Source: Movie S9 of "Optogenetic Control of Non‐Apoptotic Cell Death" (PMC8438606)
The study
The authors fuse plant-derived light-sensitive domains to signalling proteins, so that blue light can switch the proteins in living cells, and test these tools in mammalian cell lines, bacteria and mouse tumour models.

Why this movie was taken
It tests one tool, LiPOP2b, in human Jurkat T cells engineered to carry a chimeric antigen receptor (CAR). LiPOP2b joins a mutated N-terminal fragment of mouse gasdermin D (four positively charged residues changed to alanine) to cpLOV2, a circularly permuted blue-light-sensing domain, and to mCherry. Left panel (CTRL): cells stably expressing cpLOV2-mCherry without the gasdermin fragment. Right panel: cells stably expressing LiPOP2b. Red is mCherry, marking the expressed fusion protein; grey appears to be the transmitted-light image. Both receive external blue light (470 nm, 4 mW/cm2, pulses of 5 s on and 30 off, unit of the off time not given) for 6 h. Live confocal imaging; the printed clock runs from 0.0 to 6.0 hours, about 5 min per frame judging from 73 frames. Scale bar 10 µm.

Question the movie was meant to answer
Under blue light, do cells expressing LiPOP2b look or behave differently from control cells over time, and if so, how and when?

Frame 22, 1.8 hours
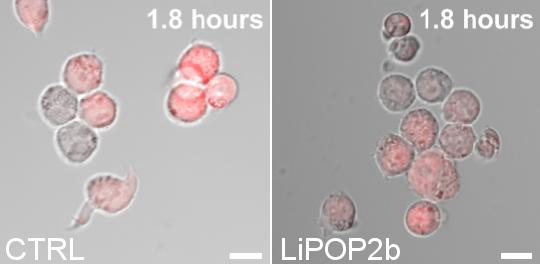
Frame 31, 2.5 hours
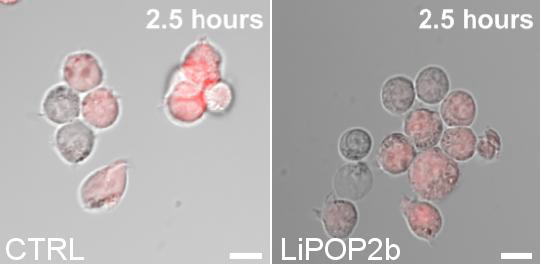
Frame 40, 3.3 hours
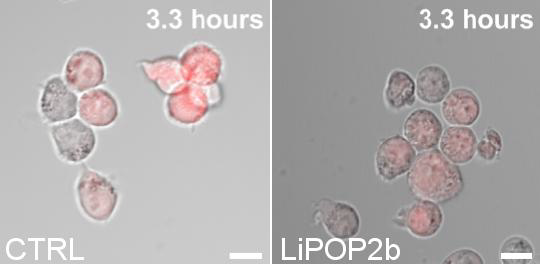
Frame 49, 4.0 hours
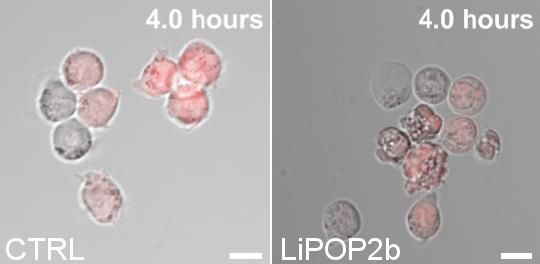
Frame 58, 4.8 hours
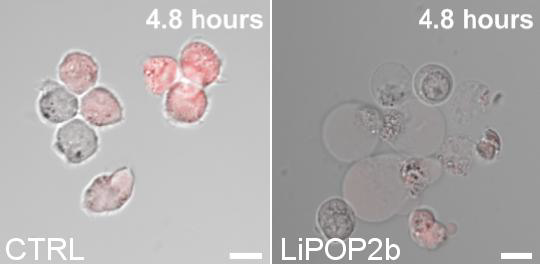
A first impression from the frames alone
Cells shrink and bleb before they balloon, so LiPOP2b death looks apoptosis-like first and lytic second. Seen: cells contract, darken and bleb (1.5-1.7 h, 3.1-3.3 h, 3.7-4.0 h, 4.6-4.8 h), then clear balloons lift off packed granules. Established: gasdermin pores are expected to let water in directly, and gasdermin damage can also reach mitochondria and activate caspases. Inference: a contraction programme (early K+ loss, Ca2+-driven actomyosin, or caspases) probably runs before water entry wins. The background predicts swelling, not this first volume loss.

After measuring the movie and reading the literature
Light-killed T cells often shrink before ballooning
When blue light switches on a pore-forming protein in leukaemia T cells, 7 of 10 cells that could be followed shrank and turned granular or bubbly, as in apoptosis, and at least 6 of them then ballooned, while 3 neighbours swelled and went pale with no shrinking first.

What cannot be tested comes first: the movie has no caspase, calcium or dye signal and there is no dark LiPOP2b movie. The sequence is seen; its cause is not.

Gasdermin D pores are usually expected to make a cell bubble and lyse. Here 7 of 10 classed LiPOP2b Jurkat cells first contract and turn dark, granular or blebbed, and at least 6 then release clear balloons. The seventh left view still condensed. The clearest cell lost 27% of its outline in two frames while mean mCherry rose 44% and total mCherry was kept. Total mCherry was roughly kept in 3 of 5 measured cells; it fell in one with a poor outline and slightly in one dim cell. In the lowest cell the contraction was only 9-13%. Control outlines also fluctuate with tracker slips, so the case rests on size, texture, blebs and mCherry together.

The first reader's title is too general. Three of 10 cells never contracted; two of them grew 18-21%, and one of these lost its mCherry within one frame. The lowest cell instead held much of its mCherry inside a full balloon for about half an hour.

The second Jurkat tool, LiPOP2a, repeats this: about six cells contract or bleb by eye, two measured ones with mCherry kept, and at least one only swells. HeLa cells round up first, but that is retraction, not proven volume loss; one fragments and one balloons while still spread. Lit controls do neither. One MLKL-killed HeLa cell ballooned without shrinking.

The best guess, about 45%, is a race between mitochondrial apoptosis and direct lysis. GSDMD-N alone can activate caspase-3, slower membrane attack favours that route, and caspase-cut ROCK1 contracts cells. Against it, normal GSDMD in THP-1 cells did not cleave caspase-3. Calcium entry driving contraction without caspases is nearly as likely (about 35%).

Figure 5f prints the condensed trio but labels bubbles only; the text says "pyroptotic morphology" and claims no co-activation of apoptotic signalling. I found no caspase-3 test of LiPOP2 in what I read. The nearest opened paper, PMC6459836, already shows GSDMD-N feeding into apoptosis, so what is left as new is the single-cell order and the two routes in light-activated Jurkat cells. It questions, but does not refute, the "non-apoptotic" label.

Limits: one field per tool, few cells, 5 min frames, compressed colour overlay.

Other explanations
1. Ca2+ entry and K+ loss through early pores contract the cell without caspases (about 0.35). For: optogenetic GSDMD gives Ca2+ flares, then bubbling (PMC8748731); abrupt onset. Against: condensed state lasts up to about 50 min in one S8 cell. Not separable here.
2. Background, phototoxic or dark-leak apoptosis (about 0.1). For: a fragment is present at frame 1; about 15-16% double-positive cells in the dark (Fig. 5i,j); no dark movie. Against: lit control panels show none.
3. Turning, detachment or focus change mimics shrinkage (about 0.05). For: control outlines fluctuate and summed red is not kept in 2 of 5 cells. Against: red rises, granules and blebs appear together, and 3 of 5 keep summed red.
4. Shrinkage by loss of contents through pores (about 0.05). Against: mCherry stays in most contracting cells; trio 2 is an exception, with a poor contour. Loss of small solutes is not tested.
Neighbour signalling could explain the near-synchronous trio but is a trigger, not a rival, and is untested.

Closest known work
Nearest: PMC6459836 (opened in passages): GSDMD-N alone permeabilises mitochondria and activates caspase-3 in 293T cells. Same: gasdermin fragment upstream of apoptosis. Left as new here: only the morphology and its timing, shrink-then-balloon beside direct swelling in one light-activated Jurkat population.
PMC9943860 (opened in passages): a slower GSDMA/D chimera shifts THP-1 cells to caspase-3, WT GSDMD does not. Same race logic; differs in protein, cell and readout.
PMC8748731 (opened in passages): optogenetic GSDMD, Ca2+ flares, bubbling; no prior shrinkage in the passages read.
PMC10366993 (opened in passages): optogenetic caspases; swelling scored as pyroptosis, persistent blebbing as apoptosis.
PMC6288192 (opened in passages): Jurkat apoptosis, blebbing and secondary necrosis, by UV or anti-Fas.
PMC5752838 (opened in passages): review of membrane changes in apoptosis, pyroptosis and necroptosis.
Not opened, abstracts only: PMC5216131 (GSDME and secondary necrosis), PMC7408007, PMC6505044, PMC5682879 (swelling with GSDMD permeability).

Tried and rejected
First segmentation flooded the background and was discarded. Tracker frames whose outline left the cell were not used (trio 3; lowest f57-58; lower pink cell; upper-right and upper-middle rerun after f40; first control seeds; S8 right cell f33-35). My earlier -31% for the top-left cell was withdrawn: identity is unsure after f21. Shrinkage in every dying cell: rejected (3 of 10 swell). mCherry level as cause of early death: not supported, the dim top pair died first, but not tested. HeLa area as volume: rejected, spread cells retract. MLKL comparison: one cell only.

